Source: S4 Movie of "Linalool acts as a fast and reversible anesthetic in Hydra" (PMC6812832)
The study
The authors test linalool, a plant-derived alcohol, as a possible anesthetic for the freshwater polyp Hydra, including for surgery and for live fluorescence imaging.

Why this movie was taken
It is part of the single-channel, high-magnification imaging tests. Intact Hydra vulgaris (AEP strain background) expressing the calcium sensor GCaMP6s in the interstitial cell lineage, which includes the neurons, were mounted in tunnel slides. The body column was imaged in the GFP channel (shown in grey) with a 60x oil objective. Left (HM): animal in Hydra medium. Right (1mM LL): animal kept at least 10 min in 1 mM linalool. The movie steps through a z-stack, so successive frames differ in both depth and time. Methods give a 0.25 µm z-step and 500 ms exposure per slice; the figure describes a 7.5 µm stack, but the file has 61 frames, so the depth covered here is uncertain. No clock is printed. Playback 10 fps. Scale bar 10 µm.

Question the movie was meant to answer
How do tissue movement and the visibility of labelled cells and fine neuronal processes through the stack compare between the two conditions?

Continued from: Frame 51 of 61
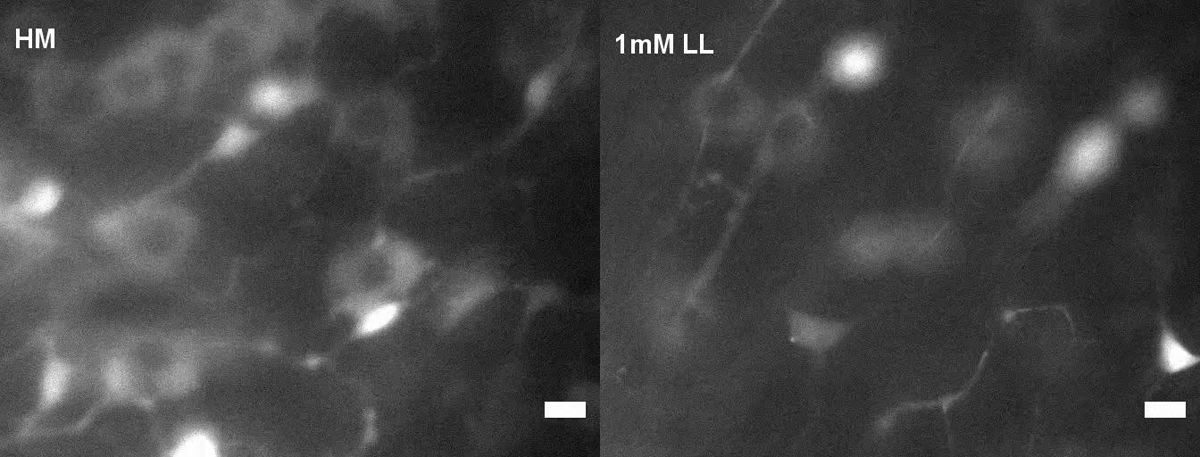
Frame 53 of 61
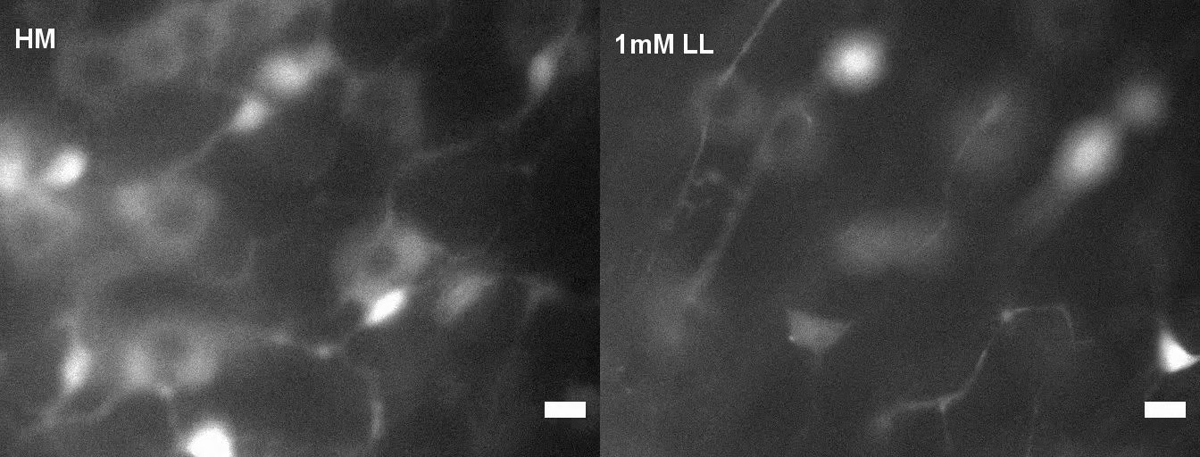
The unanesthetized body wall keeps deforming at roughly the same pace. In Hydra medium, the bright cell at the near edge travels about 10 µm and the tapered ringed cell, the compact cell and its neighbour about 7 µm, while the central ringed cell and its elongated companion cover only about 3.5 µm. The compact cell draws 2-3 µm closer to the companion sideways and pulls as far ahead of it, so narrowing across the path and lengthening along it continue together, probably under epithelial tension.

The neuron across the field now shows a process that bends into a thin strand ending at the apex of the central ringed cell. This could be a neurite reaching or passing that cell; overlap cannot establish contact. The strand emerges as the compact cell and nest soften, so it reflects depth, not growth.

In linalool, cells stay within about 1 µm. The branched neurite now joins the arc at its beaded node, and a fiber parallel to the fading main neurite sharpens below the first ringed cell, adding another traceable path through still tissue.

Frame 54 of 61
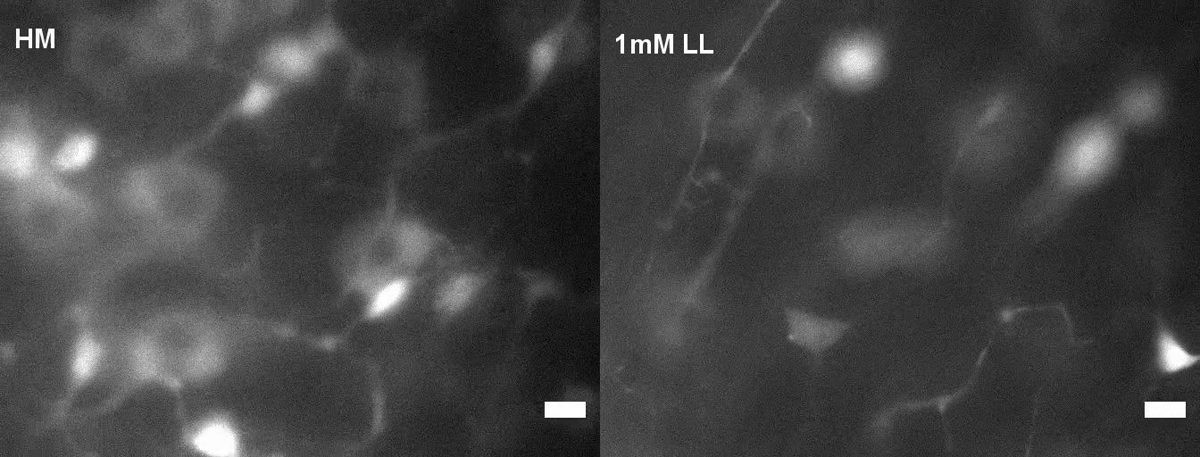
The unanesthetized body wall is still being carried along, and it keeps lengthening along its path while narrowing across it. In Hydra medium, the bright cell at the near edge moves nearly 5 µm and the compact cell, its neighbour and the tapered ringed cell about 4 µm, whereas the lower and central ringed cells move only about 2-2.5 µm. The neighbour's lead over the central cell's companion grows by about 1.6 µm and their sideways gap shrinks by about 1 µm. The neuron across the field moves 3-3.5 µm, nearly keeping pace with the compact cell, so the opening is mainly toward the slower cells behind. Uneven epithelial tension or recoil probably drives this. The neighbour's process remains traceable to the tapered ringed cell's rim.

In linalool, cells stay within about 1 µm. A hooked process sharpens over the fading second ringed cell, and the arc from the beaded node reads farther, again through depth rather than growth.

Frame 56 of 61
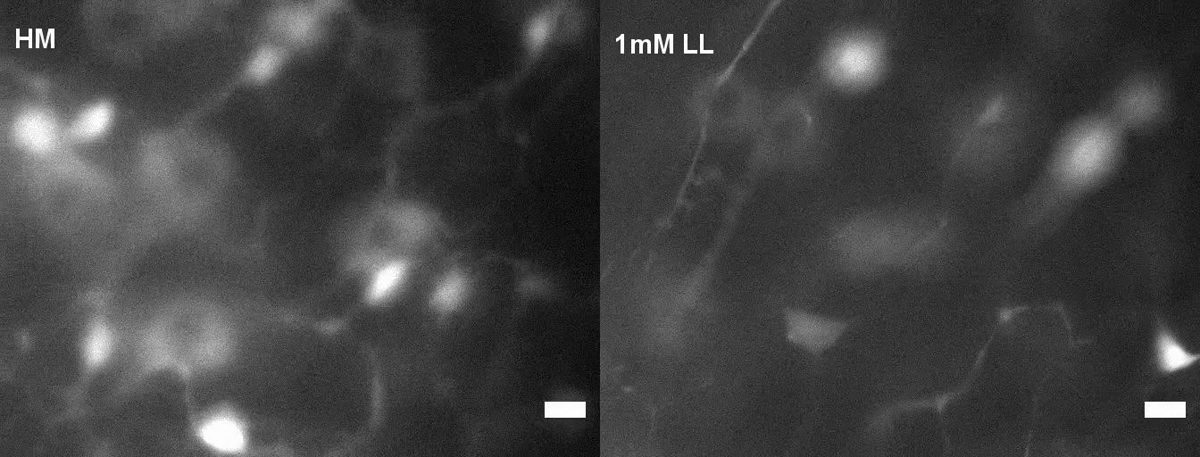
The unanesthetized body wall keeps stretching along its path. In Hydra medium, the compact cell and its neighbour travel about 8-9 µm over two steps, while the tapered ringed cell and the neuron across the field cover about 6-7 µm. The central and lower ringed cells cover only about 4 µm and the bright cell below them about 2-3 µm. Leading cells therefore pull away from those behind, supporting the stretch seen in the last step; uneven epithelial tension or elastic recoil probably drives it on top of a shared shift.

The net becomes harder to follow: the strand above the central ringed cell and the arc beside the elongated body blur, while the small body next to the latter brightens. Changing depth plus motion explains this without requiring calcium changes.

In linalool, cells stay within about 1 µm. The hooked process softens as the long fiber past the first ringed cell reads more continuously, again through depth in still tissue.

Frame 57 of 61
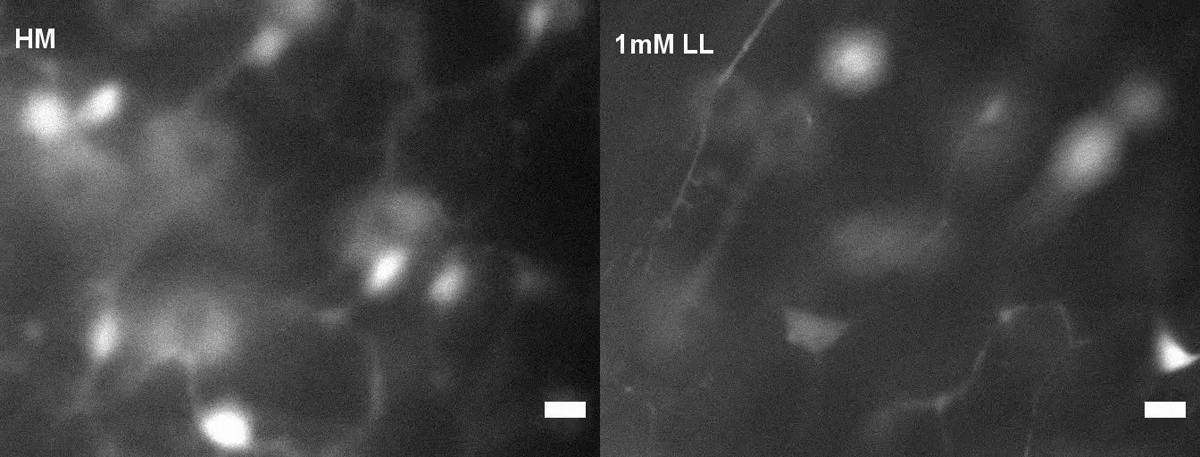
The unanesthetized body wall keeps stretching along its path. In Hydra medium, the compact cell's neighbour, the tapered ringed cell and the bright pair at the near edge move nearly 5 µm in this one step. The central ringed cell covers nearly 3 µm, and the lower ringed cell and bright cell below it only about 1.5-2 µm. The spacing opens by another 2 µm or so, probably because epithelial tension or elastic recoil is uneven, on top of a shared shift. The central cell is a little faster than before, so more of the tissue may be joining the movement.

The neighbour's process and the strand above the central ringed cell remain visible but hazy. The small body beside the elongated cell sharpens as it brightens, again favouring focus over calcium.

In linalool, cells stay within less than 1 µm, and fine side branches along the long fiber past the first ringed cell become slightly clearer, a detail that stillness preserves between slices.

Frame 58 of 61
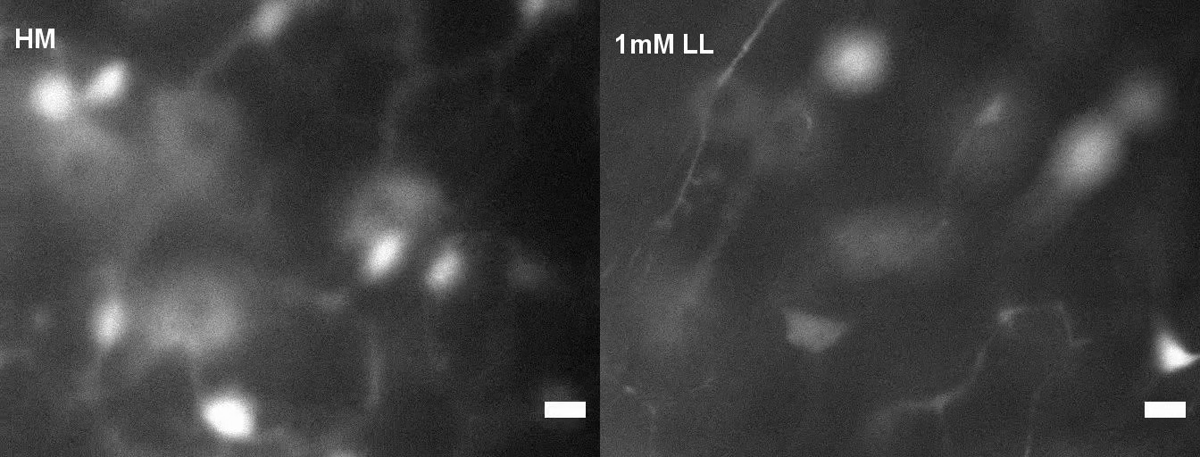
The unanesthetized body wall speeds up again and keeps stretching. In Hydra medium, the compact cell's neighbour moves about 6-7 µm and the bright pair at the near edge about 5 µm. The central ringed cell and its elongated companion cover about 4 µm, and the bright cell beneath the lower ringed cell only 2.5-3 µm. Even the slow cells outpace their previous step, so a larger shared shift, possibly whole-animal sliding, now adds to the uneven strain, which probably comes from epithelial tension or recoil.

The small body beside the elongated cell now shows a faint, thin process trailing from it, making it a probable neuron. Meanwhile, the process between the lower ringed cell and the bright cell blurs, as do the rim of the tapered ringed cell and the beaded node, consistent with faster motion plus changing depth.

In linalool, cells stay within less than 1 µm. A small tapered body over the more distant ringed cell sharpens with its thin process, again through focus in still tissue.

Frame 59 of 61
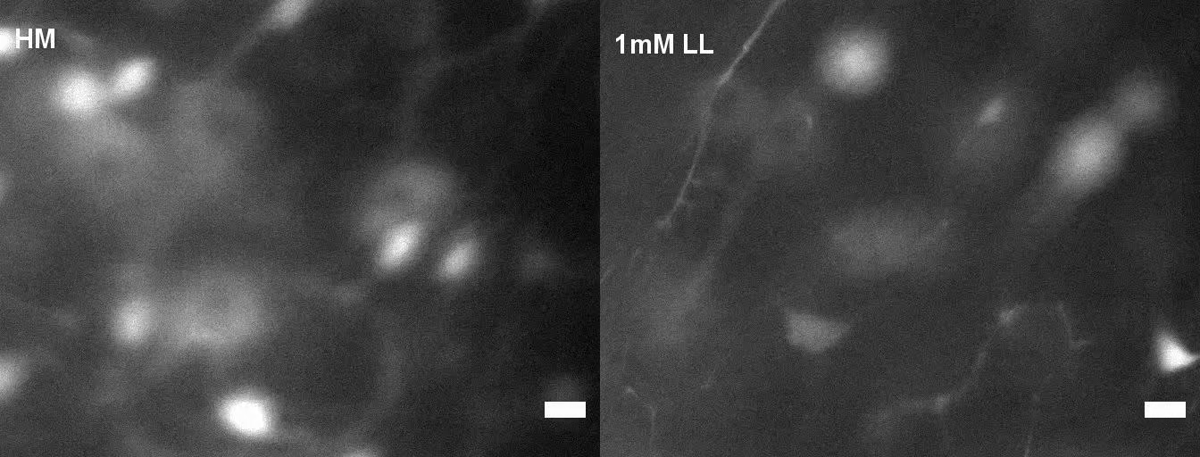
The unanesthetized body wall keeps moving fast, but its path swings sharply sideways. In Hydra medium, the bright pair at the near edge, the lower ringed cell and the small cell beside it travel about 5.5-6 µm, now almost straight across their previous course, while the central ringed cell and its elongated companion, farther along, cover only 4-4.5 µm. Trailing cells therefore gain about 2 µm on those ahead in the new direction, so narrowing along it persists while the earlier stretch fades, and more cells enter behind them. The bright cell beneath the lower ringed cell also speeds up, to nearly 5 µm, so the once-slow tissue has joined the shift. A swing shared by every cell points to the animal bending or sliding, with uneven epithelial tension or elastic rebound added.

The neighbour's process, the strand above the central cell and the small body's trailing process all blur, through faster motion plus depth.

In linalool, cells stay within less than 1 µm. The long upper fiber stays traceable, while the beaded arc softens slightly as focus steps on.

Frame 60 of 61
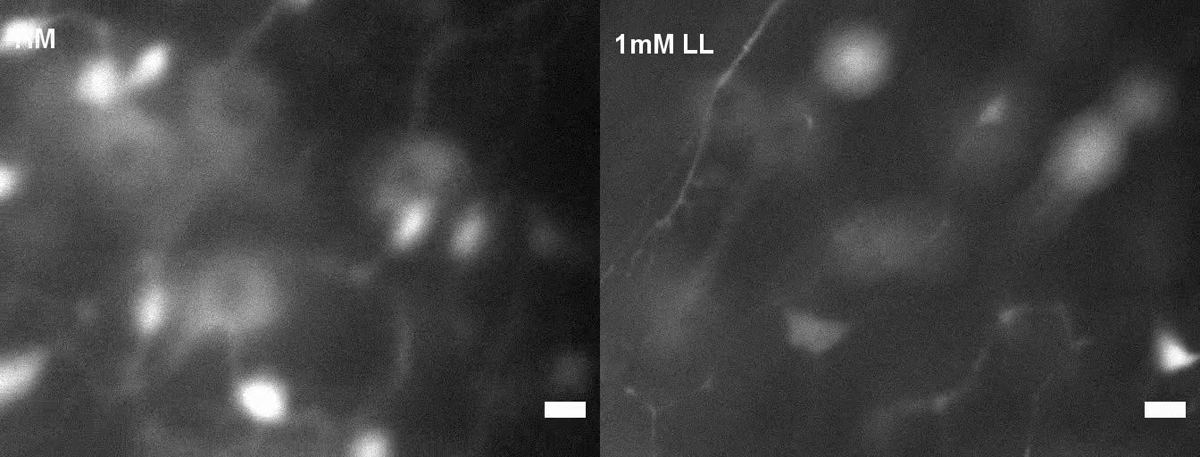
The unanesthetized body wall keeps moving fast, now more nearly as one sheet. In Hydra medium, the bright pair at the near edge, the lower ringed cell and the bright cell beneath it travel about 5-6 µm. The central ringed cell and its companions, slower before, now cover about 6-7 µm along a steeper path. The central cell has therefore joined the shift, although the bright pair still closes on it by nearly 3 µm. Whole-animal sliding or turning probably adds to the uneven epithelial tension or recoil.

Processes return despite this speed: the strand above the central cell, the curved neurite below the beaded node and the link from the lower ringed cell to the bright cell all sharpen. Speed between slices therefore does not alone explain the last step's blur, as I implied; depth or motion timing within the exposure matters too.

In linalool, cells stay within less than 1 µm, and separate neurite segments near the lower edge now read as one fork as focus steps through still tissue.

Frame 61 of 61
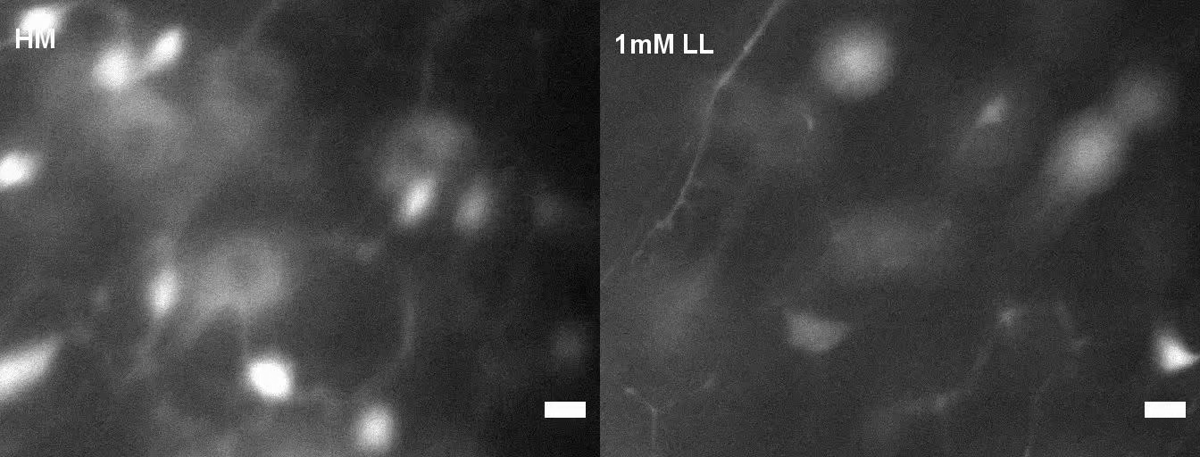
The unanesthetized body wall is still moving as the stack ends. In Hydra medium, labelled cells travel about 5-6.5 µm, slightly less than before for the central ringed cell. Cells near the trailing edge move obliquely while those across the field move straight ahead, so the bright pair closes sideways on the central cell's companion by about 2.5 µm. Rigid turning alone would not bring them together; uneven epithelial tension or recoil probably adds to a shared shift, although tilting tissue could contribute.

The curved neurite below the beaded node nevertheless sharpens and can be followed toward the bright cell entering beneath it, and the strand above the central cell clears too, again through depth or quieter exposure timing, not growth.

In linalool, cells stay within less than 1 µm; the fork and long upper fiber remain traceable as the arc softens. Overall, linalool-treated tissue holds cells in register through depth, whereas moving tissue reveals neurites only intermittently. That supports reduced body-wall movement, but does not measure neuronal activity.

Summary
Hydra's epitheliomuscular sheets carry interstitial-lineage cells embedded among them: neurons, and ringed cells that may be interstitial stem cells, nematoblasts or nematocytes. When the unlabelled epithelium moves, GCaMP6s-filled cells travel with it. No clock is printed, so times are frame numbers.

In Hydra medium, the body wall shifted about 17-20 µm between frames 1 and 2 and slowed to a creep by about frame 9. It turned back near frame 17, retreated about 11 µm, and turned forward again near frame 32. It sped up from about frame 40, swung sideways at frame 59 and still moved 5-6.5 µm per step at frame 61. Unequal travel shows that the tissue deformed, probably through epithelial tension or recoil, with possible whole-animal sliding. A probable nematoblast nest resolved around frame 23, and neurites appeared from about frame 33, more fully from frame 42.

In 1 mM linalool, cells drifted only about 1-3 µm overall. Successive depths revealed the spindle-shaped and paired neurons (frames 15-23), a beaded neurite crossing ringed cells (frames 37-47), then other fibers and forks (frames 56-61). These emerged with focus, not growth. Firing could not be read.

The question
The movie answers clearly for these two samples, but only partly for linalool's effect in general. Linalool-treated tissue moved no more than about 0.5 µm per step, so neuron bodies and thin neurites could be followed slice by slice (frames 15-23, 37-47, 56-61). In Hydra medium, tissue moved about 0.2 to 20 µm per step, reversed twice, and neurites were absent early and unevenly clear later (frames 1-2, 33-61). Motion is not the whole explanation: the view stayed hazy when movement slowed (frame 15), yet processes sharpened during fast drift (frame 60), so depth and scatter also matter. One animal per condition, unmatched depth and mounting limit the comparison. Reduced movement does not show that neurons are silenced.

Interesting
1. Body wall that lengthens one way and narrows the other. In Hydra medium, between frames 42 and 53 the compact cell's lead over the central cell's companion grew from about 40 to 56 µm while their sideways gap shrank from about 32 to 24 µm. This could be slow column contraction or extension; which one depends on the body axis, which is not shown. In other work ectodermal muscle processes run along the axis and endodermal ones around it (PMC10942621). Deformation is fairly certain; its cause is not, and tilt may contribute. Test: image one plane with epithelial calcium and membrane markers and a known axis, comparing normal and nerve-free polyps.

2. Neurites beside ringed cells. A beaded neurite crosses two ringed cells in linalool (frames 37-47), and a strand meets a ringed cell's apex in Hydra medium (frames 53-61). This could be nematocyte innervation, if the rings are nematocytes, or mere passage; a nucleus or a capsule could make the dark centre. Proximity is clear, contact and cell type uncertain. Test: a nuclear dye with neuron and nematocyte labels, then electron microscopy for synapses.

3. Touching pairs of probable neurons. Pairs appear in linalool (frames 1-47) and Hydra medium (frames 5-30), and one linalool neuron sends out a long neurite. They could be sisters from a precursor's last division, new neurons added beside the existing net, a mode of growth shown in other work (PMC10942621), or neighbours by chance. Confidence is low. Test: EdU pulse-chase with neuronal markers, or sparse lineage tracing.

